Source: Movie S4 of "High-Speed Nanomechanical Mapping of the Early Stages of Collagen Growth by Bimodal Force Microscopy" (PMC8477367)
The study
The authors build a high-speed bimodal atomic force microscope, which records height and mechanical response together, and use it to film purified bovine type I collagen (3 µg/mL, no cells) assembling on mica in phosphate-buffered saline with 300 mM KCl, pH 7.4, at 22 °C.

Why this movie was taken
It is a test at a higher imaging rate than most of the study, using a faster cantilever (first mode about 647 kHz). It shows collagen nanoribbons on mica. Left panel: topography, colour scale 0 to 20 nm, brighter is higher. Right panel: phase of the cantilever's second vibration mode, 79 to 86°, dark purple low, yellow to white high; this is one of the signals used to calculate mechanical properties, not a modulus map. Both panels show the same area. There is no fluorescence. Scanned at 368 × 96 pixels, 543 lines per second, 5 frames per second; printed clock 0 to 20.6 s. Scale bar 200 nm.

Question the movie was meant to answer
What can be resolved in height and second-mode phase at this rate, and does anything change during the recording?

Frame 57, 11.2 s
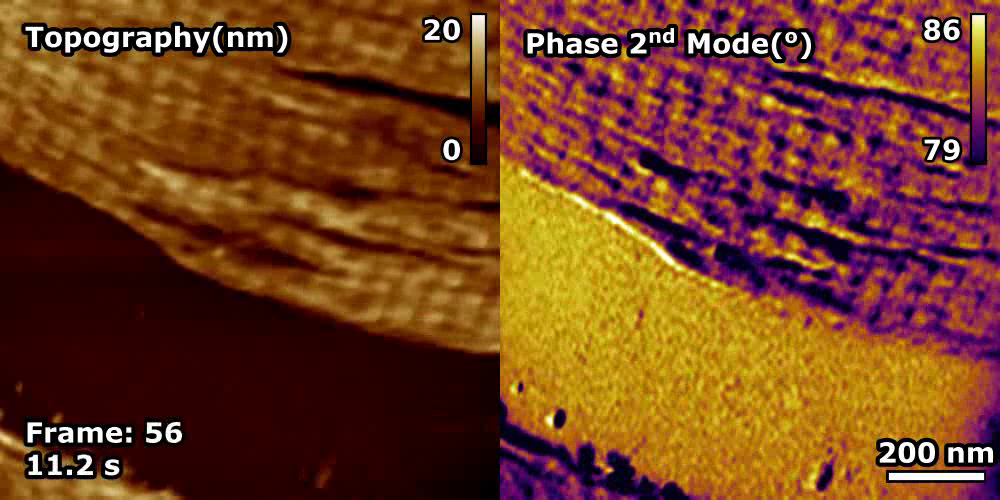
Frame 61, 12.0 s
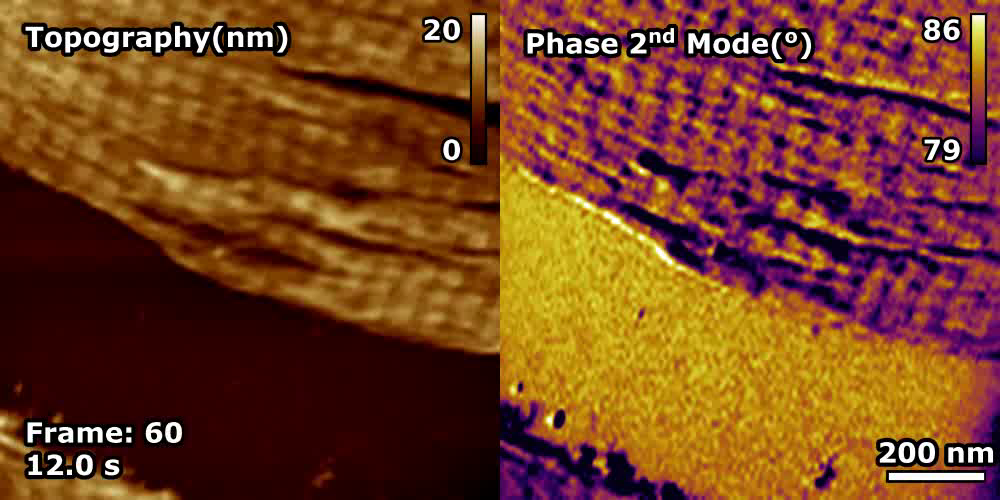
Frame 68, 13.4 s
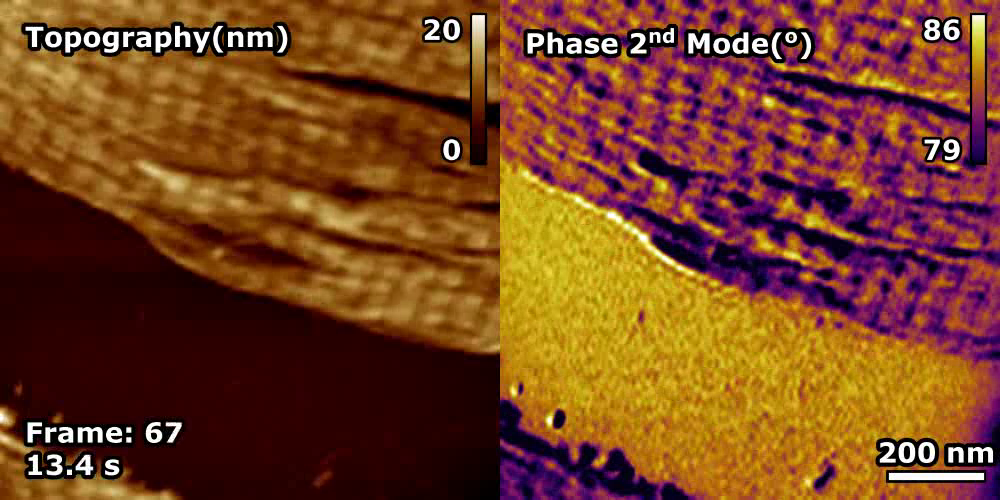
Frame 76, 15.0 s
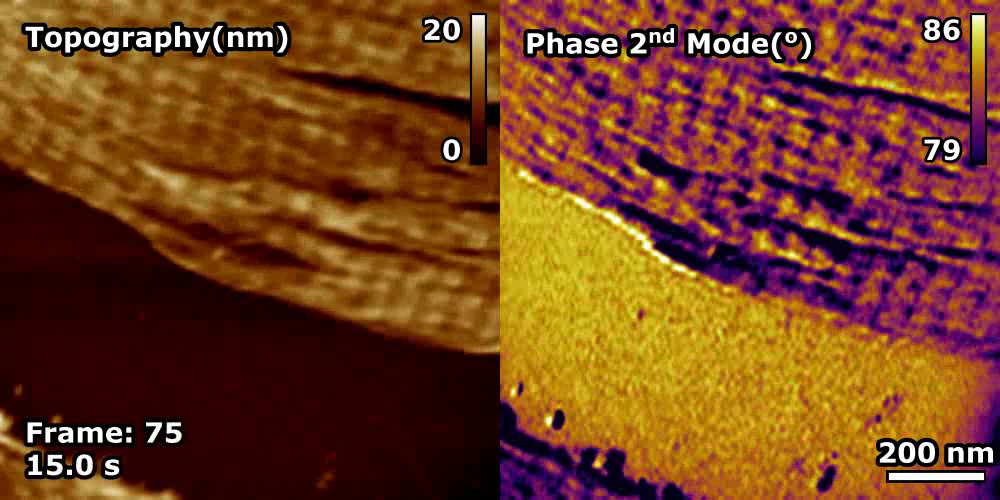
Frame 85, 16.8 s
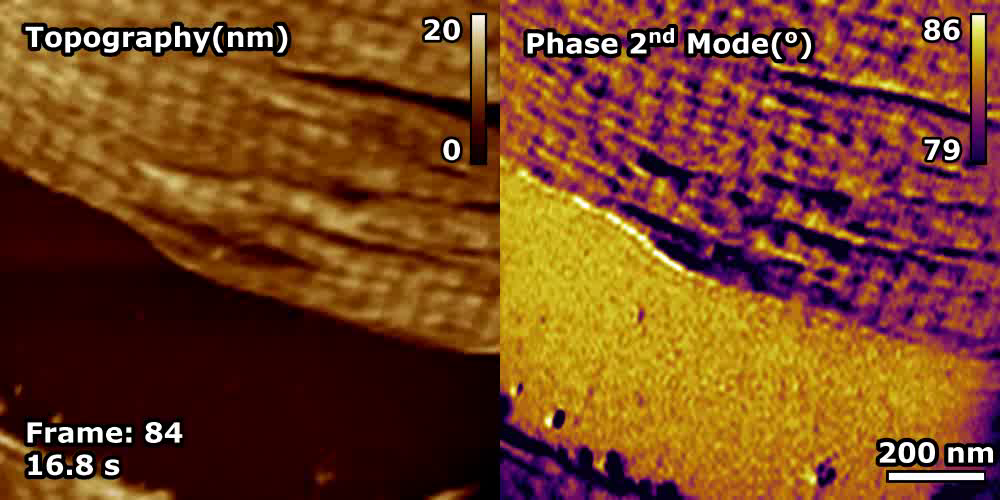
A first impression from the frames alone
A streak marks the later failure zone more than 9 s before it fails. A tall, low-phase streak cuts the margin at 10.6-11.0 s and falls in the same stretch as the tall streaks at 20.4-20.6 s. The earlier notes treat it as an isolated event. A shorter bright mark also seems to sit on this margin near the field edge around 7.6 s. Repeated catching in one place suggests a loose end or weak contact already there, so the edge may have failed from a second defect and not only from the front arriving from the cleft. The positions are seen in the frames; the defect is inference.

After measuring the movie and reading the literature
Early streak does not predict where collagen fails
A bright streak on the edge of a collagen sheet, about 10 seconds before the edge shows many streaks, is a single scan line shown three times; no lasting phase change was found there, and a disturbance spreading from the left reached that spot before the final streaks.

Two things cannot be tested here: scan direction, because trace and retrace were averaged, and whether the final streaks are lasting failure, because they occupy only the last raw frame. Everything below rests on one recording.

The collagen margin is crossed by tall streaks at the end. The proposal was that a streak about 9 s earlier marked a weak spot. The streaks are there, but the movie is a three-frame running mean: mica phase noise correlates 0.65, 0.31 and 0.02 at lags one to three. The 10.6-11.0 s streak is therefore one scan line, at 10.8 s, +13 nm and about -4 deg over 195 nm. The 7.6 s mark is one line at 7.4 s.

Five strong single-line events precede frame 95. Two of five are on the margin, both in or within one line of the final zone; three of five repeat on one line of bare mica where nothing visibly fails. A third of random margin lines would do as well, so both matching has a chance of about 0.10-0.14. The exact early line is quiet in the last raw frame over its own length.

Neither site keeps a phase change: 35% and 47% of placebo lines shift as much, while a known change at frame 62 stands out. The same test in height missed that known change, so a height defect is not excluded.

A phase drop runs along the margin before the end: 6 of 8 windows, against 0 of 24 at earlier times, with 3 of 32 control windows inside the sheet. It reaches x 300-420 in frames 98-99 and x 440 in frame 100, so it arrives at the early streak's site first.

Against this, the two rightmost windows show no earlier front, one shows a phase rise, and that stretch sinks by about 0.4-0.8 nm on most rows near the short streak before the end. A separate start at the right is possible, about 10%; drift was not separated from thinning.

I judge transient tip or feedback events at an exposed edge, plus a disturbance spreading from the left, about 75% likely. What is seen is one-line events and a travelling phase drop; their cause is inferred. Nearest opened work is on parachuting in fast dynamic AFM and bond breaking by the scanning tip. SI Figure S5, the only figure found of this field, shows an intact margin. No new biology remains; streak durations in this movie are inflated threefold.

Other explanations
A. A loose end or weak contact already there, later a separate failure (reader's reading): about 12%. For: 2 of 2 margin events near the final zone; no early front at x 460-500; slow sinking there. Against: no phase residue; f55's own line is quiet at the end; front reached f55 first. Untested: any loose end itself.
B. Feedback overshoot or parachuting alone: about 8%, and a likely contributor. For: fast scan, tall step, f55 begins near where its line climbs the sheet. Against: one line in one frame, and 3 of 5 strong events on flat mica. Direction test impossible.
C. The f55 contact itself weakened the edge: about 5%. For: a step in the left margin phase (x 150-290) appears at about frame 62, 1.4 s later. Against: that step lies left of f55, not at it (x 360-450: 0.08 to 0.24 deg).
D. Edge jitter read as streaks: explains several 3-9 nm, low-phase events in rows 64-67 at x over 440 (e.g. frames 11, 24, 69), where margin and scan lines are nearly parallel; not f38 or f55.

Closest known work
Nearest: PMC11821051 (opened, passages): parachuting, false height from feedback loss at steep edges, worse with speed. Same: false height in fast dynamic AFM. Differs: grids and simulation, every falling edge, not an isolated line.
PMC7496922 (opened, passages): fast scanning breaks streptavidin-biotin bonds. Same: tip disrupts non-covalent contacts. Differs: DNA origami, no precursor streak.
PMC4931465 (opened, passages): collagen microribbons on mica disturbed on purpose by large tapping force; collagenase clears from lateral edges. Differs: no streak precursor.
PMC8477367 (source, opened): same movie, no account of this.
PMC3749244 (abstract only): stripe noise in AFM.
Left as new: nothing biological; only that this movie is a 3-frame running mean, which I did not find stated.

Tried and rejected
The rolling-median detector was swamped by clock text and edge jitter; replaced by a single-raw-frame detector. Exact edge weighting of the running mean is unresolved: frame 104 correlates 0.64 and 0.23 with 103 and 102, against 0.775 and 0.258 for reflect padding. A margin band tied to the edge gave a noisier front than fixed rows. The residue test in height failed its positive control and is not used. Frame-82 and frame-90 height drops without phase change were treated as edge jitter. Detector not usable as a control in S1 and S3.

